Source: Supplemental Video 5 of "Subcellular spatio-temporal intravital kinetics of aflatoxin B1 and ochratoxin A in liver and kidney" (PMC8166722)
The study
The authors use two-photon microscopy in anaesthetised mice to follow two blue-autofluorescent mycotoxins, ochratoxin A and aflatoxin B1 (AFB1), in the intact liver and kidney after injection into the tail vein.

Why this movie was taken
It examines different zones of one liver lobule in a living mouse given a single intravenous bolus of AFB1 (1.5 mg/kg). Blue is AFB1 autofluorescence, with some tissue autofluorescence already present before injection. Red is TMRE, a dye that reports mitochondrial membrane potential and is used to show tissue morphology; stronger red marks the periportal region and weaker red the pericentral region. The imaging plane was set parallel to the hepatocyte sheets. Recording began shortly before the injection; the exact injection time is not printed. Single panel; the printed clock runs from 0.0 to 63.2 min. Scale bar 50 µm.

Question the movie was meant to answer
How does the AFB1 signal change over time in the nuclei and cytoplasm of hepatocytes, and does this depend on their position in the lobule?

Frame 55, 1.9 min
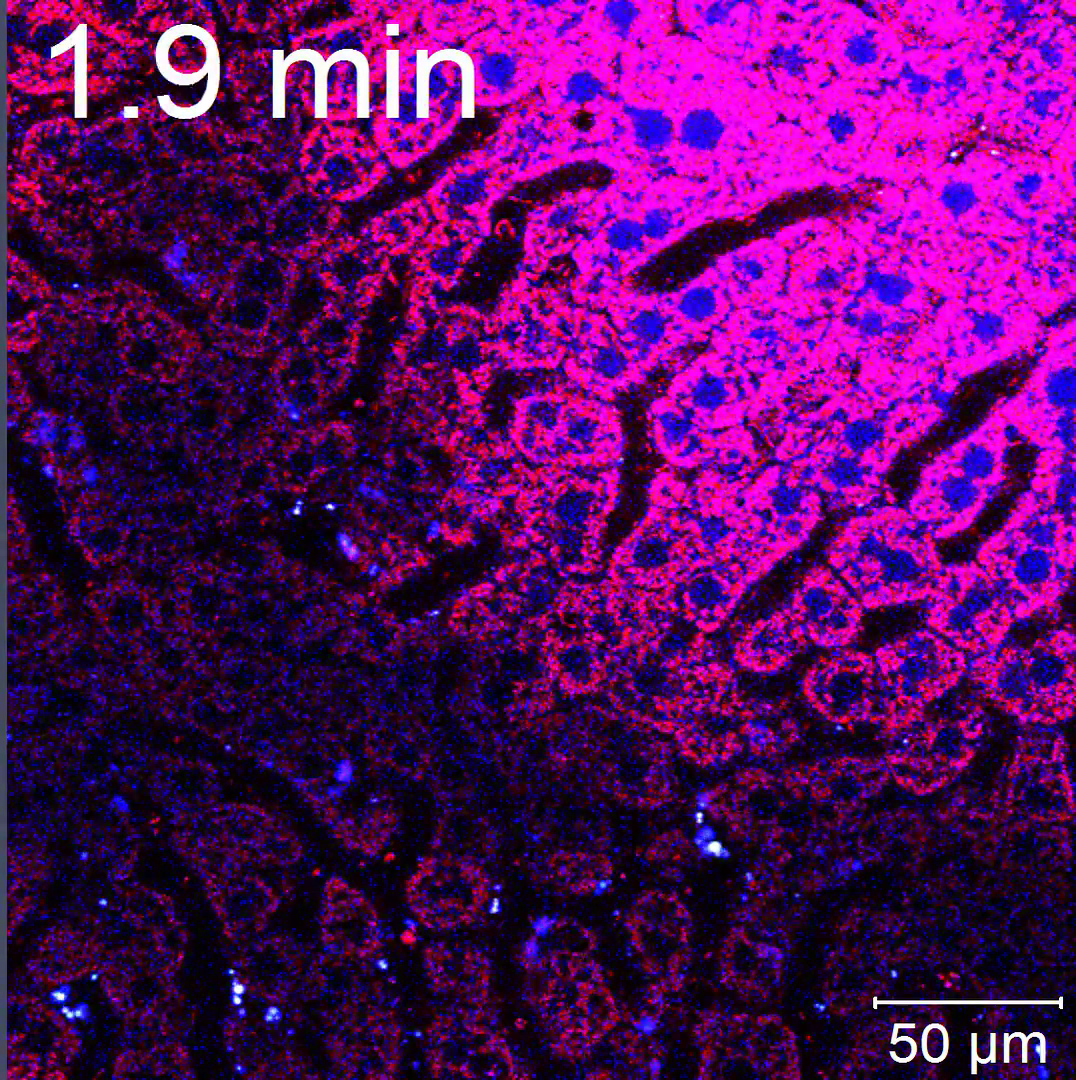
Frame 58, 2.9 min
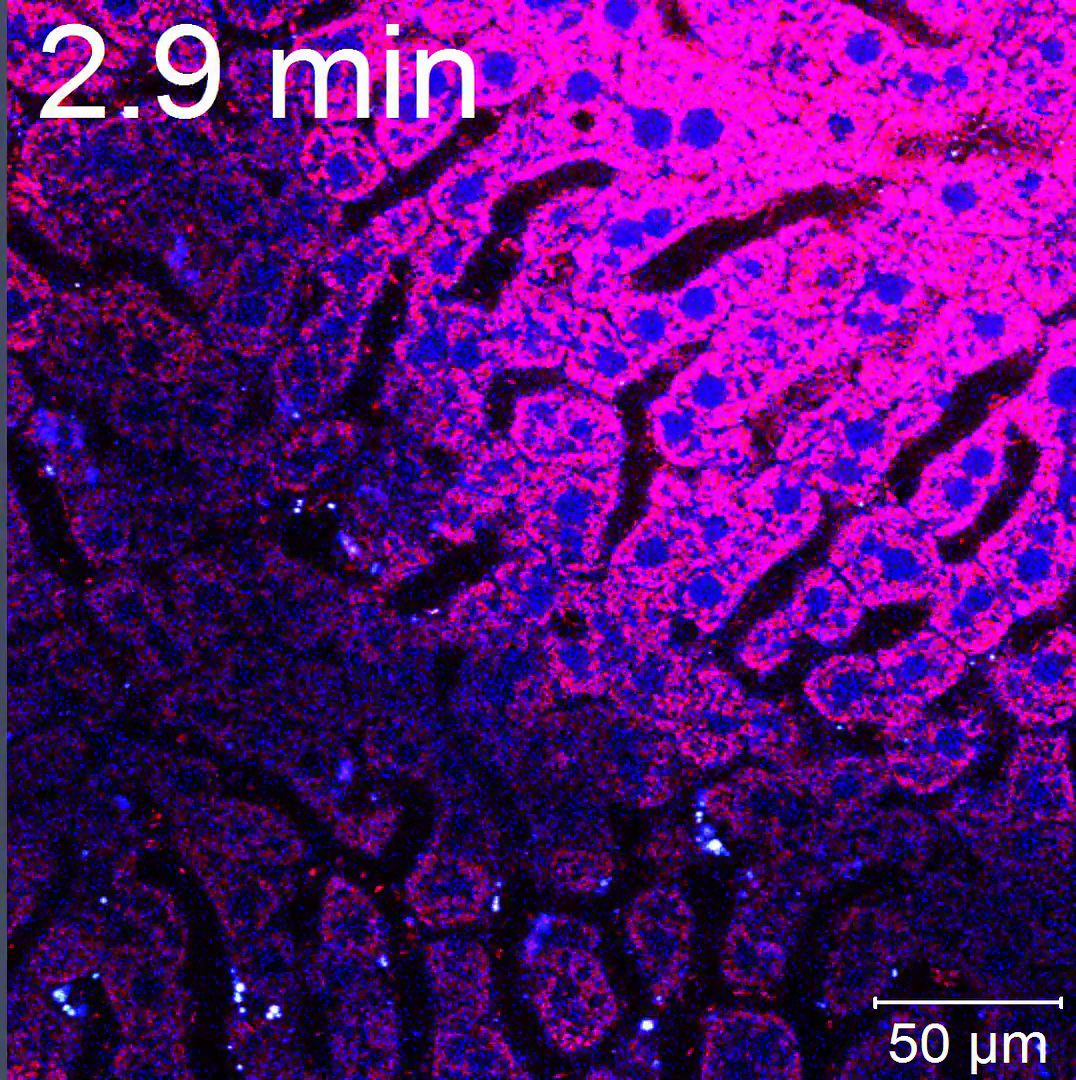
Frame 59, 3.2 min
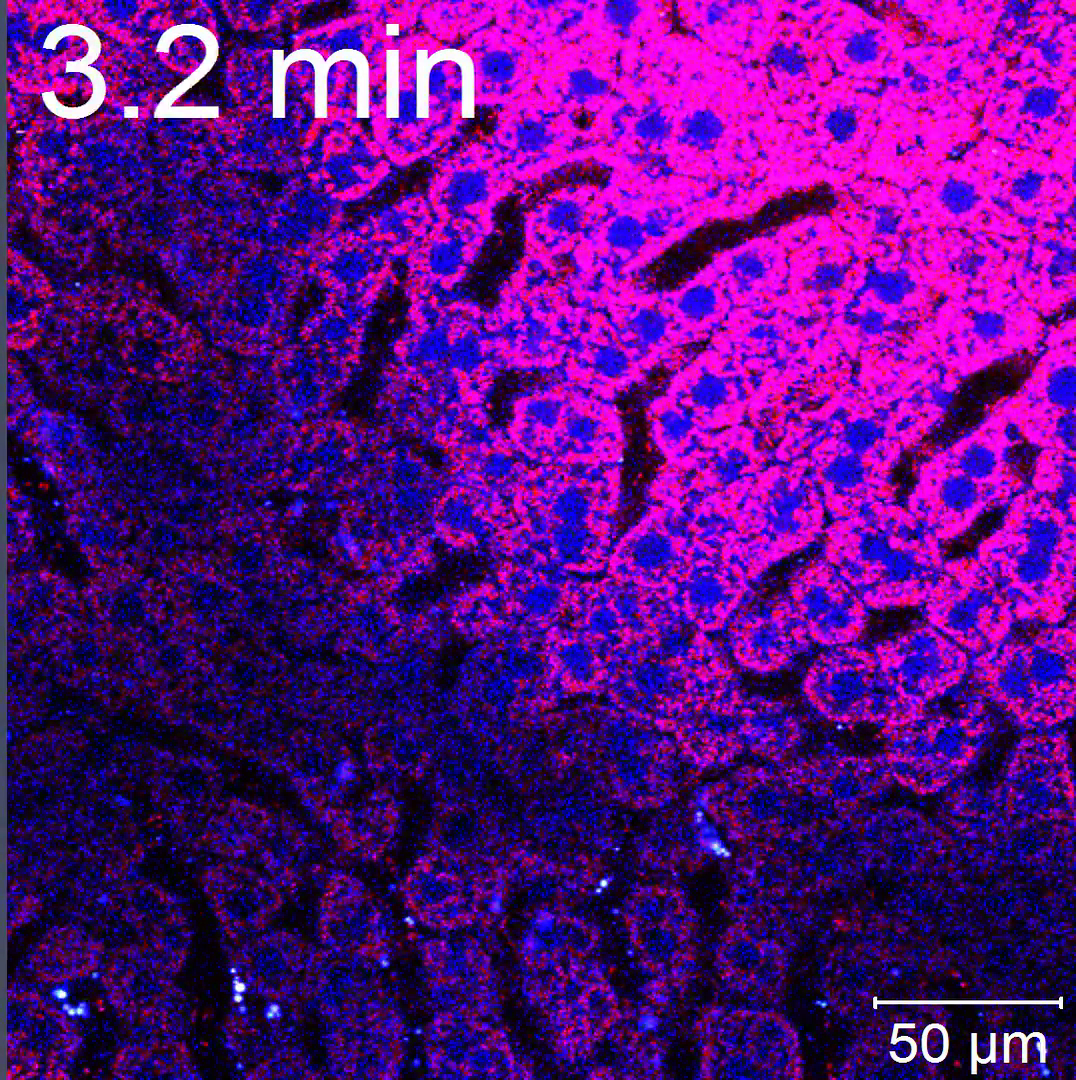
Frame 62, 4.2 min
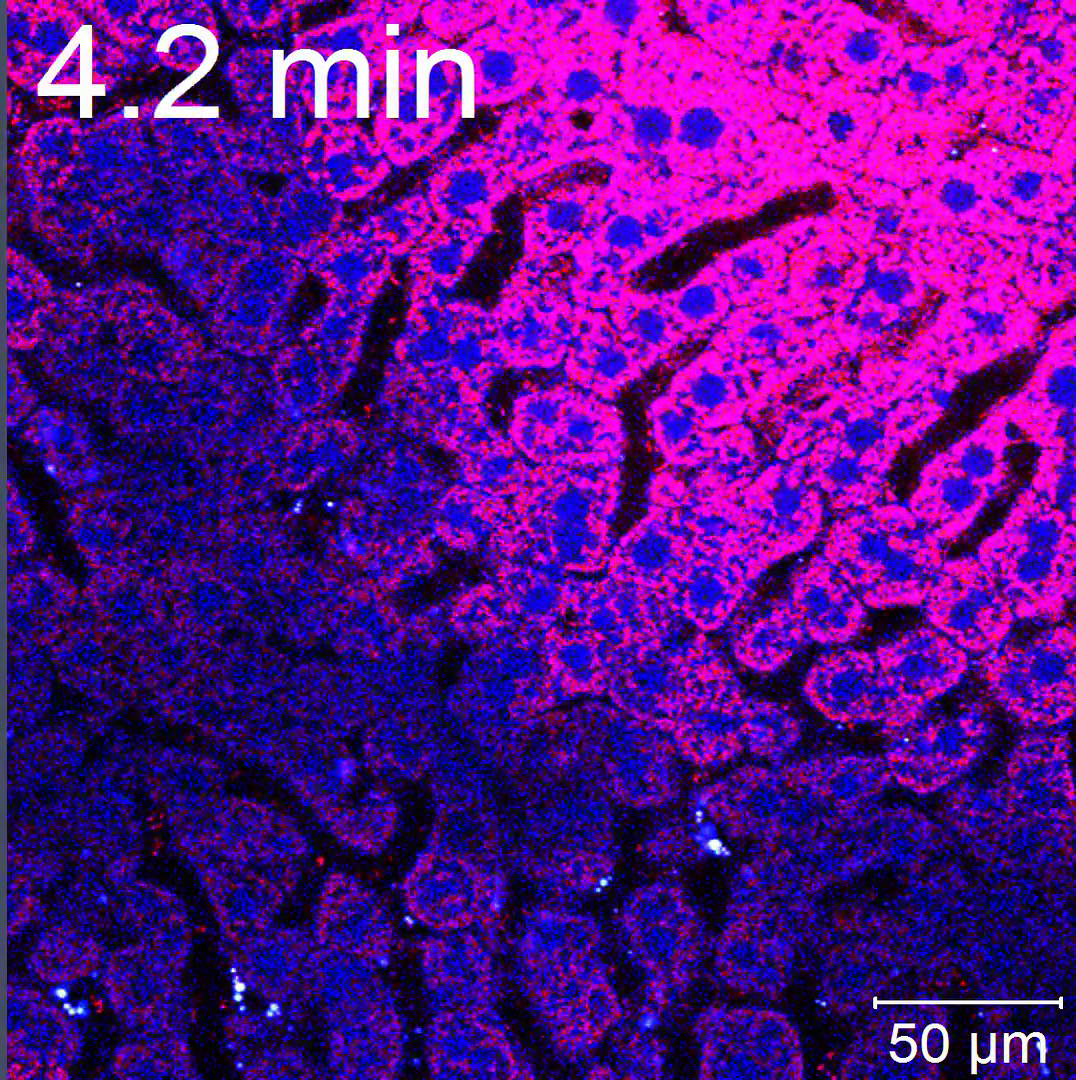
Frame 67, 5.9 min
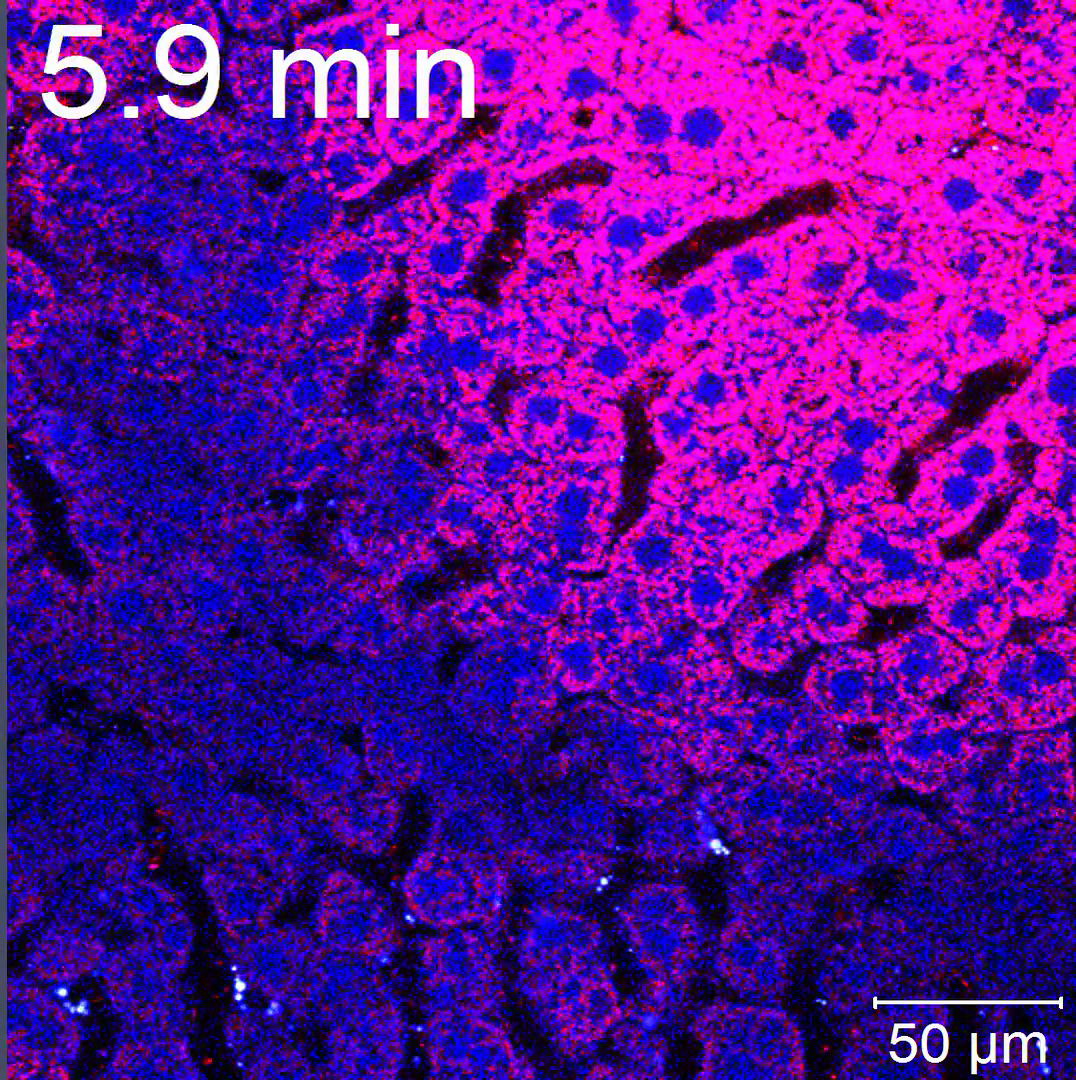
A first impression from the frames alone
AFB1 loading spreads down the lobule over minutes, far slower than blood transit. Seen: nuclei fill first at the portal end (0.8 to 1.9 min), then in the mid-zone (2.9 min), then pericentrally (4.2 to 5.9 min), with sinusoids dark throughout. Known: blood normally crosses a sinusoid in seconds. Inference: upstream hepatocytes probably extract AFB1 until they near balance with blood, so the lobule behaves like a chromatography column and the speed of the front reports binding capacity relative to flow. That would make zonal exposure depend on dose: a low dose might hardly reach the P450-rich pericentral cells. Slow systemic arrival or unequal optical detection could contribute.

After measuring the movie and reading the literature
Aflatoxin fills a liver lobule from inlet onward
After one injection into a mouse, aflatoxin fills the liver cells nearest the blood inlet first and reaches the outlet-side cells up to about three minutes later, as a moving front; upstream cells soaking it up is the likely but untested cause.

Two tests that the mechanism needs could not be run: no inert plasma tracer was given in the same animal, and AFB1 was given at one dose. The front is therefore seen; its cause is inferred.

The lobule loads from inlet to outlet. In the main movie, hepatocytes with strong TMRE, the periportal ones, reach half of their own peak at about 0.9 min, and cells about 256 µm downstream at 4.05 min, with 10 of 10 bins in order. The half-time map is smooth, follows TMRE (rho -0.87), and turns back toward earlier times at the bottom and top-left edges, which argues against a simple optical gradient. Pericentral cells are not merely too dim: loading in step, they would have read about 105-117 grey levels at frames 54-55, yet they sat at 43-47, near baseline. The front moves at roughly 1.3-1.8 µm/s.

Video 4A, the one other independent AFB1 liver recording, shows the same order in 7 of 7 TMRE classes, but the lag is 27 s and the front about 6-12 µm/s. Minutes-long spread is thus seen in one of two recordings.

Does plasma itself take that long? In both ochratoxin movies the sinusoids of all TMRE classes half-fill within a fraction of a 2 s frame of each other, though in one the 80% rise was about 5 s later in the lowest class. In the main movie, most small specks in pericentral sinusoids have no match nearby one second later, so blood there is moving. Retention of AFB1 by upstream cells fits this best. Against it, the only same-animal comparison, the dye CLF in Video 4A, lagged 24-26 s, as long as AFB1. CLF is itself taken up by hepatocytes, so it does not decide, but slow flow stays open at about one in five.

The first reader went too far twice. Front speed cannot simply report binding capacity, since it differed several-fold at one dose. A retained front does not by itself make pericentral exposure dose-dependent. "Sinusoids dark throughout" is also not exact.

The paper tabulates later pericentral peaks and plots the two end cells, but the passages read do not describe a front or explain the delay. The same group had already explained the TMRE gradient by upstream uptake. What is left as new is a timed, cell-scale view of a known kind of behaviour, and a caution, not a demonstration, that zonal aflatoxin kinetics may reflect delivery as well as metabolism.

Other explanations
1. Unequal detection, scaling or clipping: predicts equal normalised times; the synchronous model misses by about 58-74 grey levels at frames 54-55, and the authors' N10 trace is flat while N1 rises. About 2%.
2. Slow systemic arrival alone: should delay all zones alike; periportal cells are near peak at 1.9 min with pericentral cells at baseline. About 3%.
3. Slow local flow in the exposed lobe without retention. For: several-fold speed difference between movies; CLF lag in 4A. Against: specks change place, near-synchronous OTA in other recordings. Not excluded; about 22% as main cause.
4. Slower uptake by pericentral cells from blood carrying equal AFB1. Against: a true delay before the rise and late pericentral sinusoids (weak). About 6%.
5. Cell-to-cell diffusion. Linear and quadratic laws are not separable (R2 0.98 vs 0.98 at 20%; 0.96 vs 0.99 at 50%), and the slowing front slightly favours the quadratic at 50%. Unlikely beside blood flow (inference). About 2%.

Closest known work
PMC8166722 (source, opened): zonal t-max and the two end-cell curves. Left as new: the ordered times of intermediate cells, front speed, repeat in Video 4A, the OTA comparison.
PMC5316407 (same group, opened by keyword), nearest for mechanism: TMRE/rhodamine 123 gradient "due to the porto-central direction of the blood flow, which allows more uptake in the PP region". Same principle; static gradient of other dyes, no timed front.
PMC4778290 (lobule flow-network drug model, opened by keyword): simulated drug distribution with flow and zonation; no AFB1 imaging.
PMC11579514 (opened by keyword; no match).
PMC3584909 (listed, not opened): Goresky transform of dilution curves. Classical delayed-wave liver kinetics are recalled, a lead and not a test.

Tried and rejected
Gain or display artefact: rejected. Whole-field optical gradient: unlikely, half-times fall again at the bottom and top-left edges. Drift: at most 12 px, corrected. Linear vs diffusive law: not separable. CLF as transit marker: inconclusive, and not in favour. Main-movie sinusoid signal: too noisy to use alone. Nucleus-against-TMRE correlation returned NaN and was dropped.

